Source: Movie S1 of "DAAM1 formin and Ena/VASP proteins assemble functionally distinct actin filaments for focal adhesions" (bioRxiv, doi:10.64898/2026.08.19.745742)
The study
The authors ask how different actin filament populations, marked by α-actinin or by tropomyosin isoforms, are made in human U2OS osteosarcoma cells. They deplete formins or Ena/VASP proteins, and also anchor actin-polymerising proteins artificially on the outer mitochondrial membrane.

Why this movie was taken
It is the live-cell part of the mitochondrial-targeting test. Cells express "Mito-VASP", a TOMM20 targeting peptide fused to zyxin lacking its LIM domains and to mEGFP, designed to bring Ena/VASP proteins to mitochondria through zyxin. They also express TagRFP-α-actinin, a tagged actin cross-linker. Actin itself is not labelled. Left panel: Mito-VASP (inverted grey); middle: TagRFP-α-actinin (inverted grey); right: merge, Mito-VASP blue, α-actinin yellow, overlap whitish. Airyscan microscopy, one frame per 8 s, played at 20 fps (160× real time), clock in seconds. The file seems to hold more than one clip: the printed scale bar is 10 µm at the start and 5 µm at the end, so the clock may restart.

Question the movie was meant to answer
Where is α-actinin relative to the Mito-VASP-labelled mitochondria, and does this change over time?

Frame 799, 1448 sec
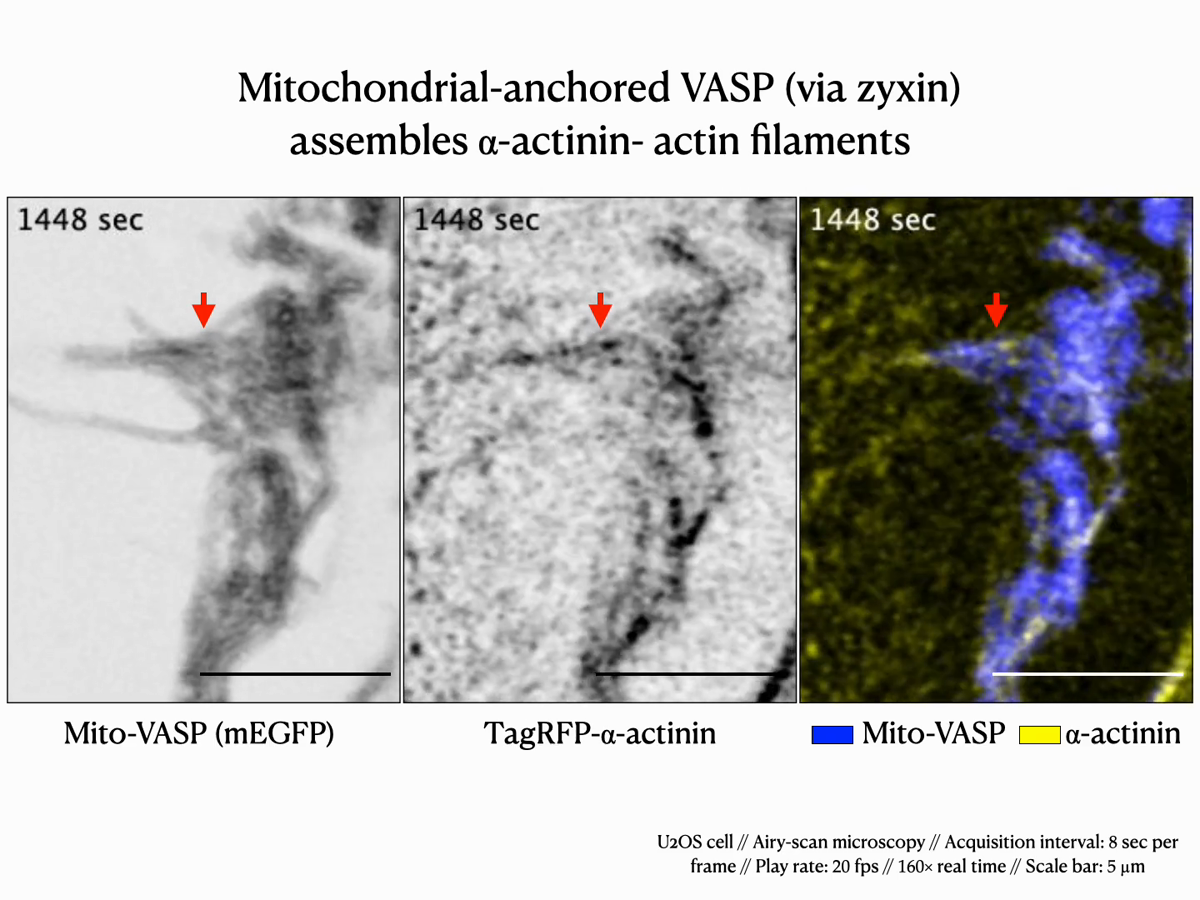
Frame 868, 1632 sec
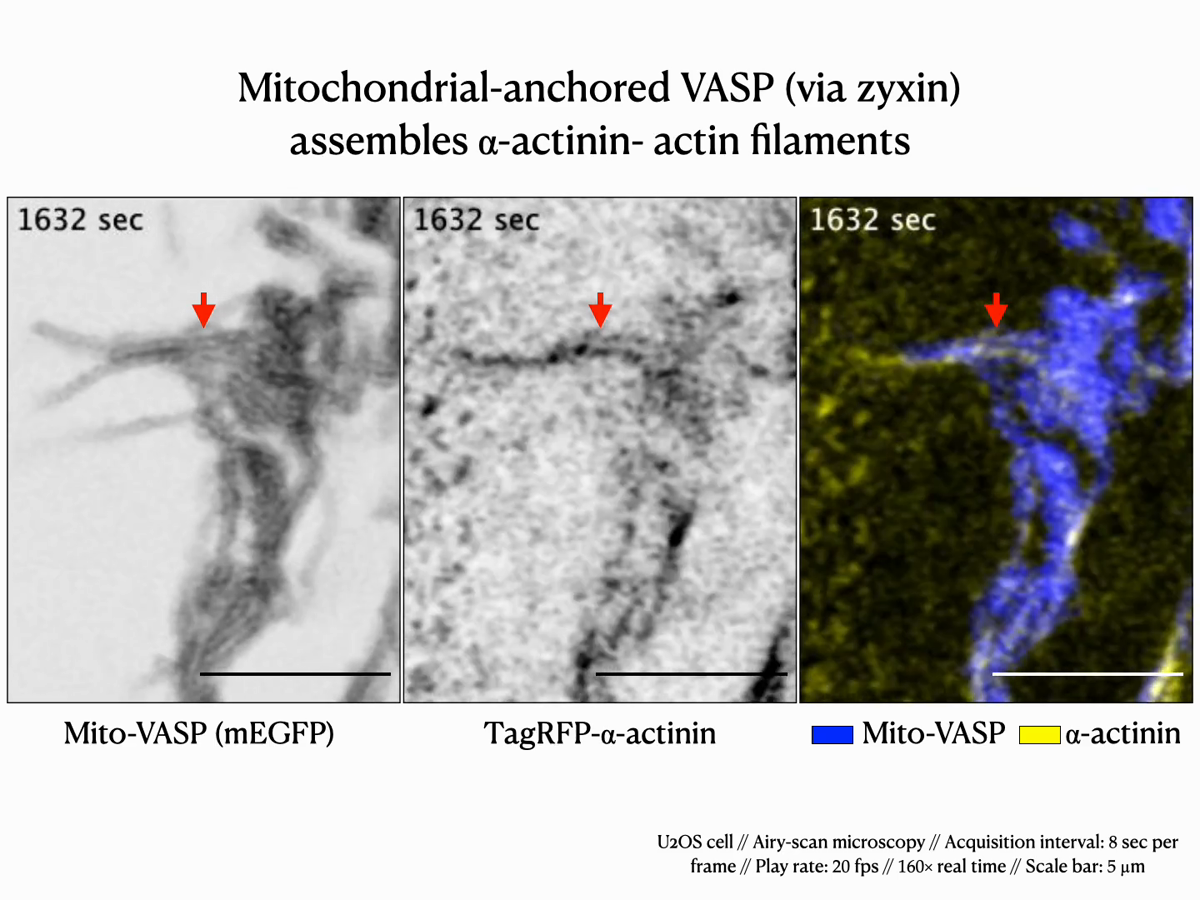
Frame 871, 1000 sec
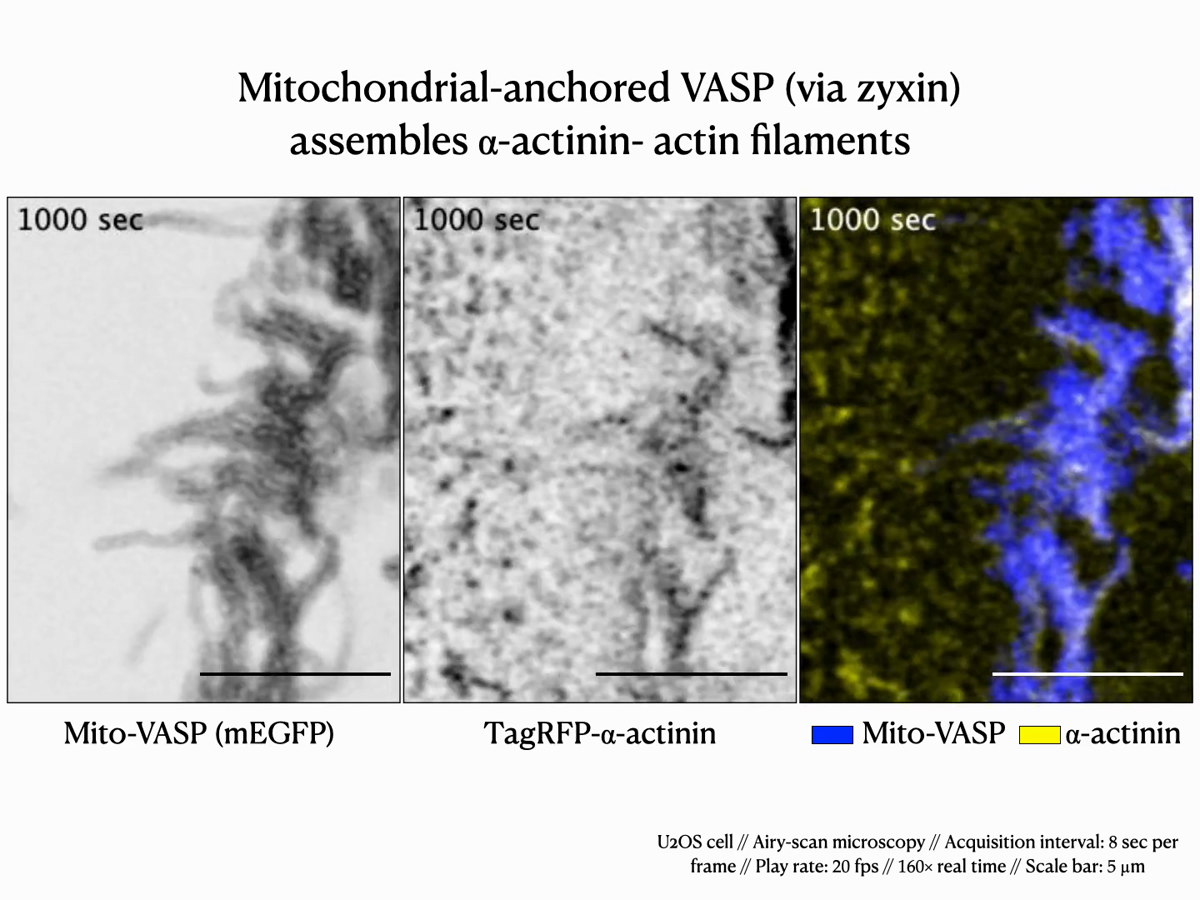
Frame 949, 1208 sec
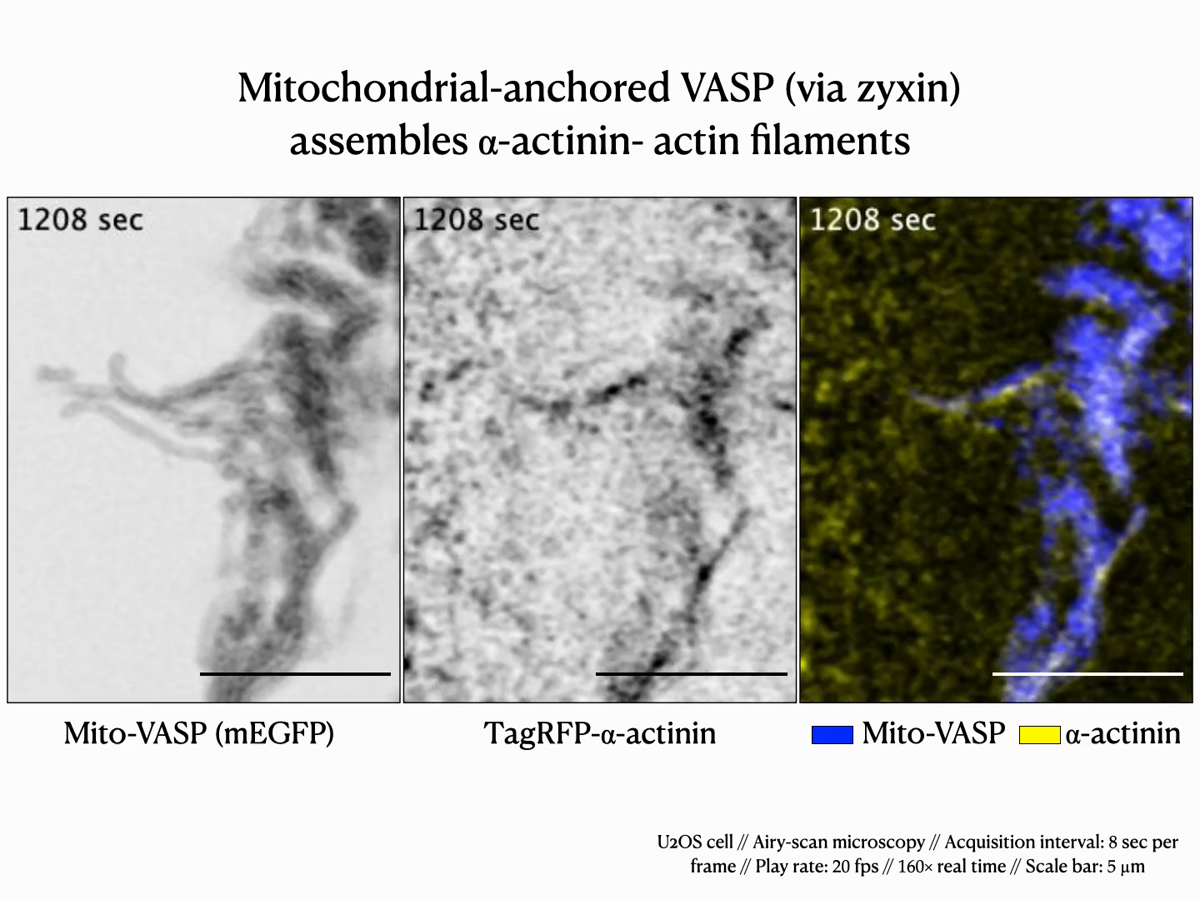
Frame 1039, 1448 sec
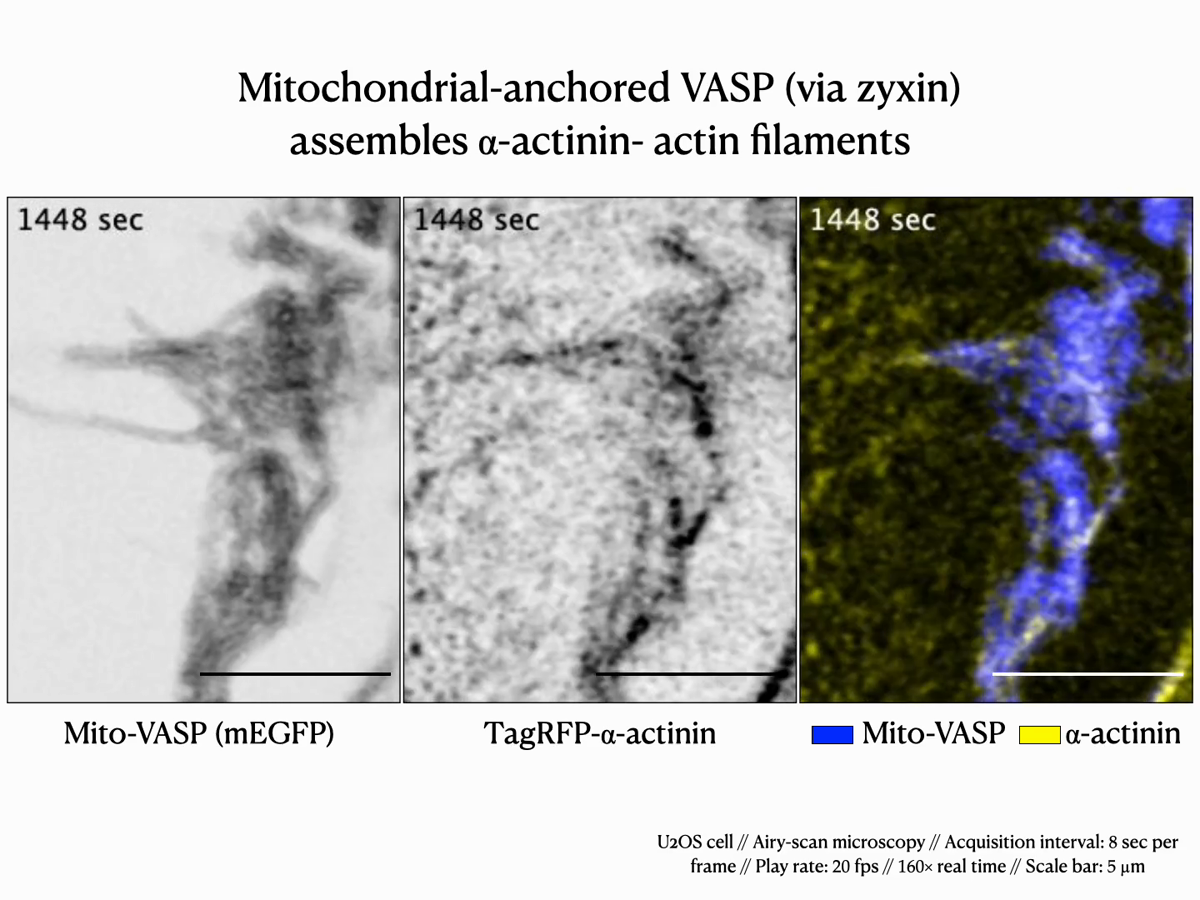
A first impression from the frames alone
A tubule extends past its α-actinin strand, which stays behind on the older part. The strand reaches the tubule tip at about 1072–1080 s. The tubule then lengthens by roughly 2 µm, leaving a new tip with Mito-VASP but little α-actinin. The extension is therefore not led by an α-actinin bundle, and new Mito-VASP membrane does not acquire α-actinin at once. The lag could be the nucleation and bundling delay on newly exposed membrane, which would give an assembly rate. Motor pulling is inferred only.

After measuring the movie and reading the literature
Thin mitochondrial tip outruns its α-actinin strand
In one cell, a thin mitochondrial tubule carrying an actin-building factor shot out by about two micrometres and ended with no detectable actin cross-linker (α-actinin) on its outer part while the strand stayed on the older part; this happened in three of four clear extensions, and cause and delay are untested.

What cannot be settled comes first: actin, microtubules and motors are unlabelled, there is one cell and one plane, and no other movie shows this construct. Cause is inferred.

What is seen is a thin Mito-VASP tubule that advanced at least 2.0 µm between 1080 and 1120 s (rough agreement in the wider clip). In its first step, 1.2 µm in 8 s, the α-actinin strand largely kept up: the outer tubule still read 41 at 1088 s, just above background. The strand then stopped and the tubule went on. Averaged over 1104-1128 s the outer part carried 3.0 units, the same as empty background (null 1.5, sd 13.7), while the neighbouring segment carried 50-54 on almost equal Mito-VASP (30 against 33-34). A signal up to half the strand's could be hidden.

The finding was counted afterwards. Of 10 advances flagged by the tracer, 4 ended bare, 5 carried α-actinin and 1 lay between. Inspection showed that five were jumps between tubules or focus changes; the rest are four real extensions, of which three end bare, two perhaps on one tubule.

So the later part of this extension had no strong α-actinin bundle at its front; the first step may have had one. The proposed delay, and an assembly rate from it, are not supported: the tip dimmed from 1136 s without acquiring a strand, giving only a censored delay of over 30 s. A lower single tubule built no strand in 104 s of unbroken tracing, although it is weakly positive (12.5 against 0.1; 13 of 33 frames) and its mean rises slightly with time, 12.5 to 18.8, which leaves slow build-up possible.

I favour, at about even odds, a bundle lying mainly where tubules run together, from which single tubules move away. Tips were α-actinin-positive in 11 of 17 thick and 17 of 52 thin upper frames, and the strand stayed when Mito-VASP beneath it halved. Thickness is not a rule: thin tips carried 53-71 at 1296-1304 s. Motor pulling is known for such tubules but untested here.

The paper reports none of this dynamics, but prints the static contrast without comment: Figure S8E has thin branches poor in α-actinin, and Figure S8C-D thin branches with zyxin and Evl or Mena but little actin. Figure 3K and one S8E row show thin tubules that have α-actinin. Its quantification uses the brightest tubule. The nearest precedent is filopodia with α-actinin kept proximal. What remains new is a small live example from one cell.

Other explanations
1. Nucleation/bundling delay (first reader's lag), about 20%. For: α-actinin is on thin tips at other times, and the lower tubule's mean rises slightly across windows, 12.5, 14.0, 18.8, which a slow build-up would give. Against: no catch-up on the tip before it dimmed at 1136-1144 s, so at best a censored delay of over 30 s (from 1104 s); the lower tubule did not build a strand over 104 s of unbroken tracing (1048-1152 s). Later sightings cannot be tied to the same tubule. No rate can be derived.
2. Detection limit: weak α-actinin on the tip, about 20%. For: the lower tubule's level (12.5) would be invisible in the four-image test (sd 13.7). Against: it would still be far below the neighbouring 50-54, so the step remains.
3. Focus, channel timing or background puncta, about 10%. For: dimming at 1136-1144 s; the tip lies in the punctate left margin; no live Airyscan methods found. Against: Mito-VASP is even to 1128 s and the bare tip lasts several images; puncta are included in the null.
4. A pre-existing cellular actin cable on which mitochondria lie: not separable without actin label.
Uncross-linked actin on the tip is compatible with 1, 2 and the best explanation. Fixed Figure S8C-D insets show little actin on some thin branches that carry zyxin and Evl or Mena, which speaks weakly against it.

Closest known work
Nearest opened: PMC2910478 (opened). In B16F1 filopodia α-actinin-1 is proximal and absent distally, and lateral filopodia lengthen at the tip with no T-plastin. Same: cross-linker stays proximal as the tip lengthens. Differs: actin-driven plasma-membrane protrusion with labelled actin.
PMC7478960 (opened): thin mitochondrial tubules extend and retract, KIF5B-driven on microtubules. Same motion; no cross-linker, no targeted Ena/VASP.
PMC10215794 (opened): review; loss of microtubules or KIF5B prevents mitochondrial protrusions.
PMC8478941 (abstract only): α-actinin and fascin sort apart in bundles.
Left as new: only that a tubule coated with an Ena/VASP recruiter can run ahead of its α-actinin strand in live imaging (3 of 4 extensions, one cell). Searches found nothing closer.

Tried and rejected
Single-image tests of the tip: too noisy, hence the four-image average with matched null. First frame-to-clock mapping skipped images and was corrected. Frame blending: correlation falls gradually (0.55, 0.47, 0.39 to 0.06 at 80 s), no two-frame averaging pattern. Thickness as sole cause: rejected by equal Mito-VASP across the boundary. A catch-up time: not measurable. An earlier draft said the lower tubule stayed poor for more than 200 s and that no α-actinin reached the tip throughout; the re-check narrowed this to 104 s of unbroken tracing with weak positive signal, and to a bare tip from 1104 s. Half of the automatically flagged advances were tracing jumps or focus changes.

